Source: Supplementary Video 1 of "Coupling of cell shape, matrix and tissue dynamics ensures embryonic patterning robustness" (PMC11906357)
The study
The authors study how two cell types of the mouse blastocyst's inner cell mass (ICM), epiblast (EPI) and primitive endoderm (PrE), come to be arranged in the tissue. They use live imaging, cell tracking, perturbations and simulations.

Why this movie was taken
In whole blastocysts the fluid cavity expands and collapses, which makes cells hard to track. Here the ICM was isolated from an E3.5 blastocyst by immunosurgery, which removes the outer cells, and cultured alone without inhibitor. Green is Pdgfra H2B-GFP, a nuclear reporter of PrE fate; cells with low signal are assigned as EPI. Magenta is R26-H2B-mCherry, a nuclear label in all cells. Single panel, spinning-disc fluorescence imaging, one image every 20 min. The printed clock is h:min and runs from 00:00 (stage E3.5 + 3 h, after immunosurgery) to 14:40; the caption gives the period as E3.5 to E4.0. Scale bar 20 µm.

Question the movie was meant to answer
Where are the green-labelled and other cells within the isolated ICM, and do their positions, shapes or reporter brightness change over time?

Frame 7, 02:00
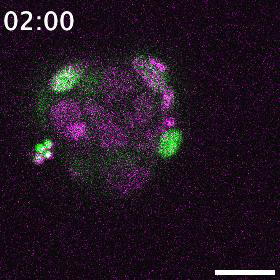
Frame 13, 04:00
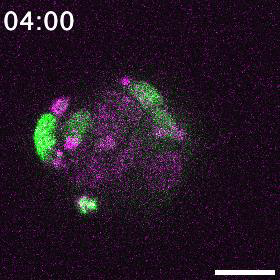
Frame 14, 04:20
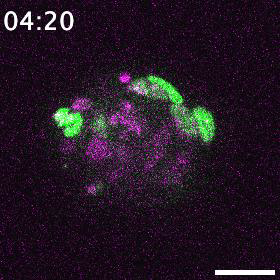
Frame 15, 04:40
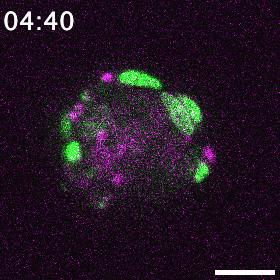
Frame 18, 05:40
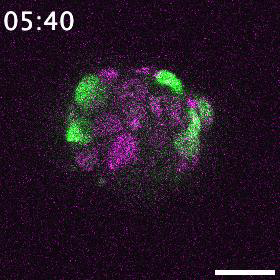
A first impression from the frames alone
Remnants outside the tissue keep both markers, while most of those lodged in it show only H2B-mCherry. Seen: compact bodies standing clear of the tissue mostly carry both Pdgfra H2B-GFP and mCherry (01:40-04:00, 06:00, 07:20-09:00, 12:20, 13:40). Bodies in gaps between PrE nuclei, against their ends or in the core are mostly mCherry-only (05:00, 06:40-07:20, 09:20, 11:20, 14:40). Known: GFP is more easily quenched by acid than mCherry. Inference: position may sort remnants by fate. Extruded ones keep GFP, and those taken up by neighbours may lose it in phagolysosomes. If so, some mCherry-only bodies could be dead PrE cells rather than dead epiblast, and PrE cells may be clearing corpses while they form the layer. The simpler alternative is that epiblast cells die inside and PrE cells die at the surface.

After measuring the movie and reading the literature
Dead-cell remnants inside the tissue lack green reporter
In one cultured mouse inner cell mass, one to three dead cells floating outside keep both fluorescent labels for up to hours, while nearly all compact bodies lodged in the tissue show only the red one, but the movie cannot tell whether those lost a green label or never had it.

The test that matters came out without support: I found no body in this movie that convincingly passes from double-marked to mCherry-only. Automatic linking gave four apparent losses of GFP and six apparent gains, which look like mitosis, focus loss or swaps between a nucleus and a nearby body. The linking is weak, with 172 links against 83 in shuffled frames, so conversion is not excluded either. Whether bodies lie in acid compartments cannot be tested, as no membrane or lysosome label is present.

What is seen is a colour difference. Detached bodies are double-marked in 22 of 27 detections, but these are about one to three dead cells seen repeatedly. Lodged bodies outside large green objects are double-marked in 0 of 216 detections, from at least 11 distinct bodies. Without that exclusion the core is still 1 of 107, the exception being a dividing PrE cell. The rim is 60 of 225, apparently mostly PrE nuclear texture, so a double-marked corpse there could be missed. Lodged bodies have GFP/mCherry of about 0.25, below epiblast-like pixels (about 0.43) and far below PrE nuclei (2.4-2.9); detached bodies have 0.8-1.2. Some mCherry-only bodies sit on the outer face of PrE nuclei, so the contrast is detached versus lodged or attached.

Two explanations are about equal. Lodged remnants may have been engulfed and lost GFP: mouse blastocyst cells engulf apoptotic neighbours, and lysosomes degrade GFP while red protein accumulates. But extruded apoptotic cells were LysoTracker-positive too, and body numbers stop rising after frame 34. Or the lodged bodies came from reporter-low cells, or from trophectoderm lysed at immunosurgery, and never had GFP.

The one other movie with these reporters, an aPKC-inhibited ICM, shows many mCherry-only bodies. One may lose GFP over about 40 min, but its identity is uncertain and the ICM is drug-treated. A second apparent case failed.

The paper does not discuss these bodies in the text searched, though Fig. 1c and Extended Data Fig. 4d show them; Figs 3 and 4 and Extended Data Fig. 2 add nothing on them. Against PMC8085119, the nearest paper opened, only the colour pattern in one isolated ICM is left as new. Its use is a caution: an mCherry-only fragment should not be scored as dead epiblast by colour alone. Following remnants in 3D with membrane and lysosome labels and bafilomycin would decide.

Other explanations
(1) Origin, about 40%, not separable from the lead: lodged bodies come from reporter-low cells and the 1-3 detached corpses from PrE cells. For: lodged G/R at or below EPI pixels; no double-marked stage in the core apart from a mitosis (1/107); no conversion found. Against: mCherry-only bodies are also common in the PrE rim (151 detections, up to 9 at once), which is suggestive only.
(2) Trophectoderm debris from immunosurgery, mCherry+ and Pdgfra-negative, about 15% as main source. For: debris removed only by pipetting; small Hoechst-bright bodies after, and also before, surgery; membrane-labelled debris on an isolated ICM (Video 2). Against: few spots in the first hour (1.0 per frame).
(3) H2B-mCherry in autolysosomes of living cells, about 5%. For: RFP accumulates basally. Against: bodies are large and often brighter than nuclei.
(4) Mitotic chromatin: explains double-marked rim objects at 06:20-06:40, not persistent mCherry-only bodies.
(5) Channel shift, scaling or bleaching as main cause: unlikely, since detached and lodged bodies differ in the same frames.
In Video 7, red fluorescence from the drug is not excluded (inference, untested).

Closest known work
PMC8085119 (opened passages), nearest: apoptotic cells in mouse blastocysts are engulfed by neighbours in ICM and TE, or extruded; 95.8% of TUNEL+ nuclei co-localise with LysoTracker. Same: tissue, inside-versus-extruded split, acid compartments. Differs: no lineage reporter, no GFP/mCherry comparison, not an isolated ICM. Left as new: only the colour pattern of remnants in one isolated ICM.
PMC9385206 (opened passages): GFP is degraded in mammalian lysosomes, RFP accumulates. Same mechanism; differs: autophagy reporters in cell lines.
PMC4409078 (opened passages): review, more apoptosis in ICM than TE, proposed to remove mispositioned cells. Differs: remnants not followed.
PMC5120222 (opened passages): pyknotic nuclei excluded from lineage counts. Differs: not analysed.
PMC7612538 (abstract only): Drosophila reporter of apoptosis and efferocytosis. Differs: macrophages, purpose-built reporter.

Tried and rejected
A loose tissue mask put the detached corpse inside the tissue; replaced. Exclusion of large green objects was re-run without it; the rim result weakened. Automatic linking found 4 apparent losses and 6 apparent gains of GFP; none accepted, and about half of all links could be chance. Video 7 body A (G/R excess 0.85-1.0 to 0.02) rejected as conversion: the white object at frames 1-2 appears to become a nucleus by frame 3. A dim-GFP inner nucleus turning clumpy at frame 31 (mitosis or death) could not be followed.

